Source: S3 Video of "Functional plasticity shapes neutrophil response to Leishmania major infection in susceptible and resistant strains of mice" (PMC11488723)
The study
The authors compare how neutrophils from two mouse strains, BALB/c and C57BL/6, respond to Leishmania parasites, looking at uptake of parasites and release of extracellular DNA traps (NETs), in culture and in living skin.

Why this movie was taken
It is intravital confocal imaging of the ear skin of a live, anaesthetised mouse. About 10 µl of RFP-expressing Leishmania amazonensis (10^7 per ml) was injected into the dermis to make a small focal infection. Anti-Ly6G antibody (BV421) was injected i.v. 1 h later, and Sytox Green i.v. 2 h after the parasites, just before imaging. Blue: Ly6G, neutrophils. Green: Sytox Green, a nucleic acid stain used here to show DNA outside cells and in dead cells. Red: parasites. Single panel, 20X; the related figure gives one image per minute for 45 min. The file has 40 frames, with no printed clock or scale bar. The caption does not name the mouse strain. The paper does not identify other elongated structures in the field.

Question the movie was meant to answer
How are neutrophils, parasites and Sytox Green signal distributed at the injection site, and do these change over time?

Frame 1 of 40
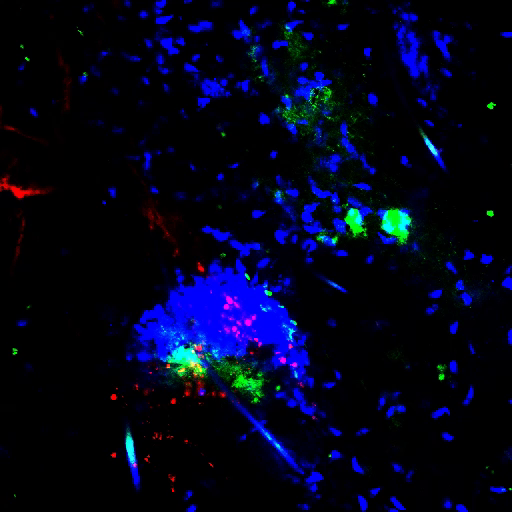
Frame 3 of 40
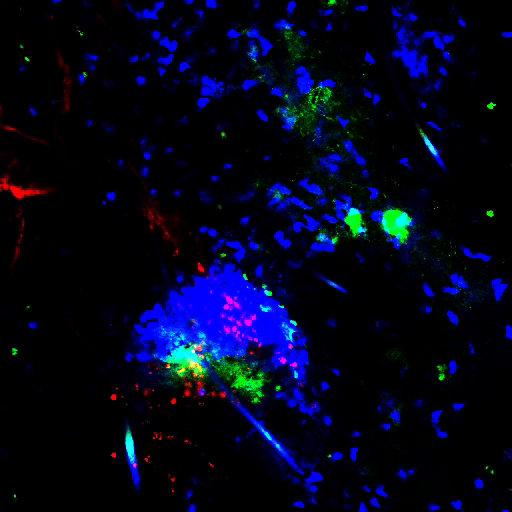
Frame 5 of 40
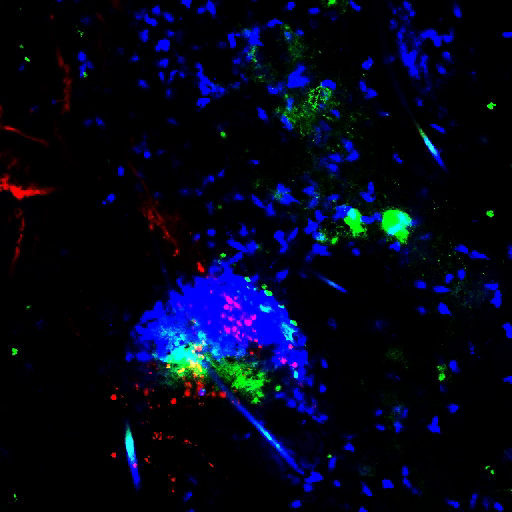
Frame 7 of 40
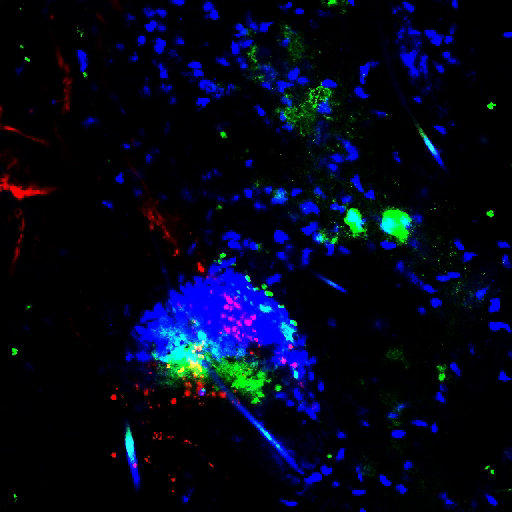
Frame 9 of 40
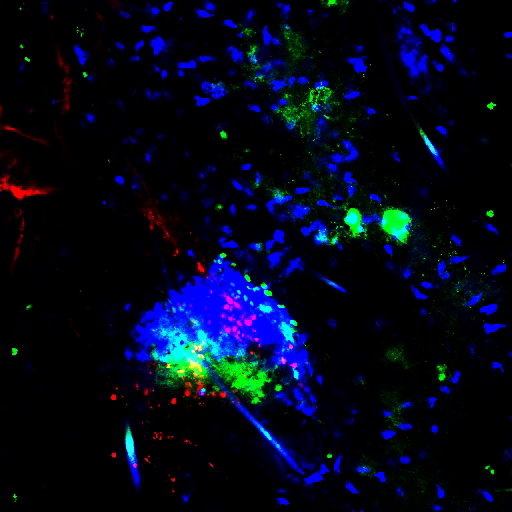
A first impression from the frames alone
One Ly6G-positive body among the parasites turns Sytox-positive in place. Seen: in the first frames this body shows Ly6G signal touching or overlapping RFP and no clear Sytox. Between about frames 5 and 12 it turns pale as Sytox is added, and it then keeps its position. Nearly all other Sytox gain occurs in a crowd where single cells cannot be followed. Inference: this may be one neutrophil touching or carrying parasites that loses membrane integrity or exposes chromatin. It could therefore time single-cell death after parasite contact. Late dye arrival at a cell already dead would look the same.

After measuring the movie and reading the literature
Parasite-associated neutrophil in mouse skin gains DNA dye
One motionless neutrophil-marked body that overlaps a Leishmania signal gains a DNA dye on one side over about ten frames, but dozens of other spots in the same swarm do the same with or without parasites, and the movie cannot tell a cell dying from dye arriving late at a dead one.

The deciding tests cannot be run: there is no z-stack, no dye-first control and no NET marker, and contact between this body and a parasite predates the movie. What follows is one followed body plus site counts in one movie, with a weaker second.

Below the swarm, among RFP bodies beside the long hair, sits one round Ly6G-positive body. It does not move in 40 frames. An RFP spot overlaps its lower half and is not blue bleed-through. In frame 1 it is essentially Sytox-negative. A compact green spot appears in its upper right, 3 pixels from the RFP peak, and rises from 9 to 192 between frames 1 and 10. The half with RFP follows later, and RFP does not fade. The surrounding ring is still dark early (9 when the spot is 135), so this is not glow from the patch; after about frame 20 the two merge. The observation holds, starting slightly earlier than stated.

It is not rare. Sixty Ly6G-positive sites in the cluster change likewise, 7 of the 60 with RFP, and three RFP/Ly6G bodies can be watched doing it. S2 has 22 such sites, one with red. Parasite-bearing sites show no head start: 7 of 17 against 142 of 292 by frame 21 (p 0.62), 13 of 17 against 221 of 292 by frame 38. Seventeen sites cannot exclude a moderate effect, and its direction shifts with threshold.

Death or dye? Onsets are spread across the movie, which a single arrival time would not give. But neighbouring sites turn more alike than chance (6.5 against 10.9 frames), sites already positive in the cluster brighten together in the first seven frames, and 9 of 14 far pre-stained bodies also brighten. Sytox was injected just before imaging. A spreading dye front therefore explains much, and this body turns in that window, immobile from the start. I put loss of integrity during recording at 0.40 and late dye at 0.45. If it died, whole anti-Ly6G IgG is a further possible cause: the authors used a Fab elsewhere to avoid antibody-mediated neutrophil death.

The paper calls the movie swarming and netosis, shows this field as BALB/c in S13B and reports less NET release by infected cells. Rounded swarm neutrophils whose material turns dye-positive and apoptosis of infected skin neutrophils are known. Only the time course of one body is added. It is an ordinary example and cannot time death after parasite contact.

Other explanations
1) Late dye access to an already leaky cell, 0.45: dye was injected just before imaging, neighbours turn together, pre-stained sites also rise early; against, spread of onsets over 40 frames and this body leading its ring. 2) Separate DNA or NET fragment at another depth, about 0.1: off-centre start, and a Ly6G-poor green body at (218,388) rises in the same frames; against, signal fills the Ly6G outline. Not excludable without z. 3) Antibody-induced neutrophil death, not separable: the authors made a Fab for Fig 7 to prevent antibody-mediated death (S12), whereas S2/S3 used whole IgG. It is a cause under the death reading. 4) Blur from the patch: rejected for f3-13, contributes after about f20. 5) Parasite nucleus staining, about 0.05: Sytox peak is 3 px off the RFP peak and RFP persists; RFP+ Ly6G- bodies nearby are positive in 0 of 19 by f11, 2 by f14, but 5 by f38. 6) Bleed-through, gain, drift, focus: rejected for f1-14; two other hairs lose green while the long hair gains.

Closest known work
Nearest: PMC11488723 (opened), same movie: swarm-level NETs and dead cells and an infected-versus-uninfected comparison; only the time course of one body is extra. PMC8298094 (opened, passages): zebrafish swarms; rounded, non-motile pioneer neutrophil is propidium-negative, then released material turns positive; same kind of single-cell event, but sterile injury with dye present beforehand. PMC3280984 (opened, passages): infected skin neutrophils more Annexin V+ (53% vs 19%), by flow at 12 h, not time-lapse. PMC7660907 (opened, passages): intravital views of infected neutrophils, some apoptotic-looking, taken up by dermal macrophages at 24 h. PMC8302578 and PMC7957080 (opened, passages): no such time course in the passages read. PMC4682131 (abstract only): L. amazonensis NETs in human neutrophils in vitro.

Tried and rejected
Rejected for f1-14: drift, repeated frames, focus, bleed-through, global gain; blur from the patch before about f14. Rejected: uniqueness of this body. Looked for a parasite effect, not found: positive by f6/11/14/21/30/38, RFP+ 1/2/3/7/10/13 of 17, RFP- 18/55/88/142/189/221 of 292; direction varies with threshold: at 60, RFP+ is lower to f21 then higher at the end (100% vs 87%), at 130 it is lower throughout (53% vs 67% at f38). The local-synchrony test went against independent single-cell deaths, so the death probability was lowered from 0.55 to 0.40. A check stopped on an empty mask and was rerun. Nine literature searches; none returned single-neutrophil Sytox timing after Leishmania contact in skin.

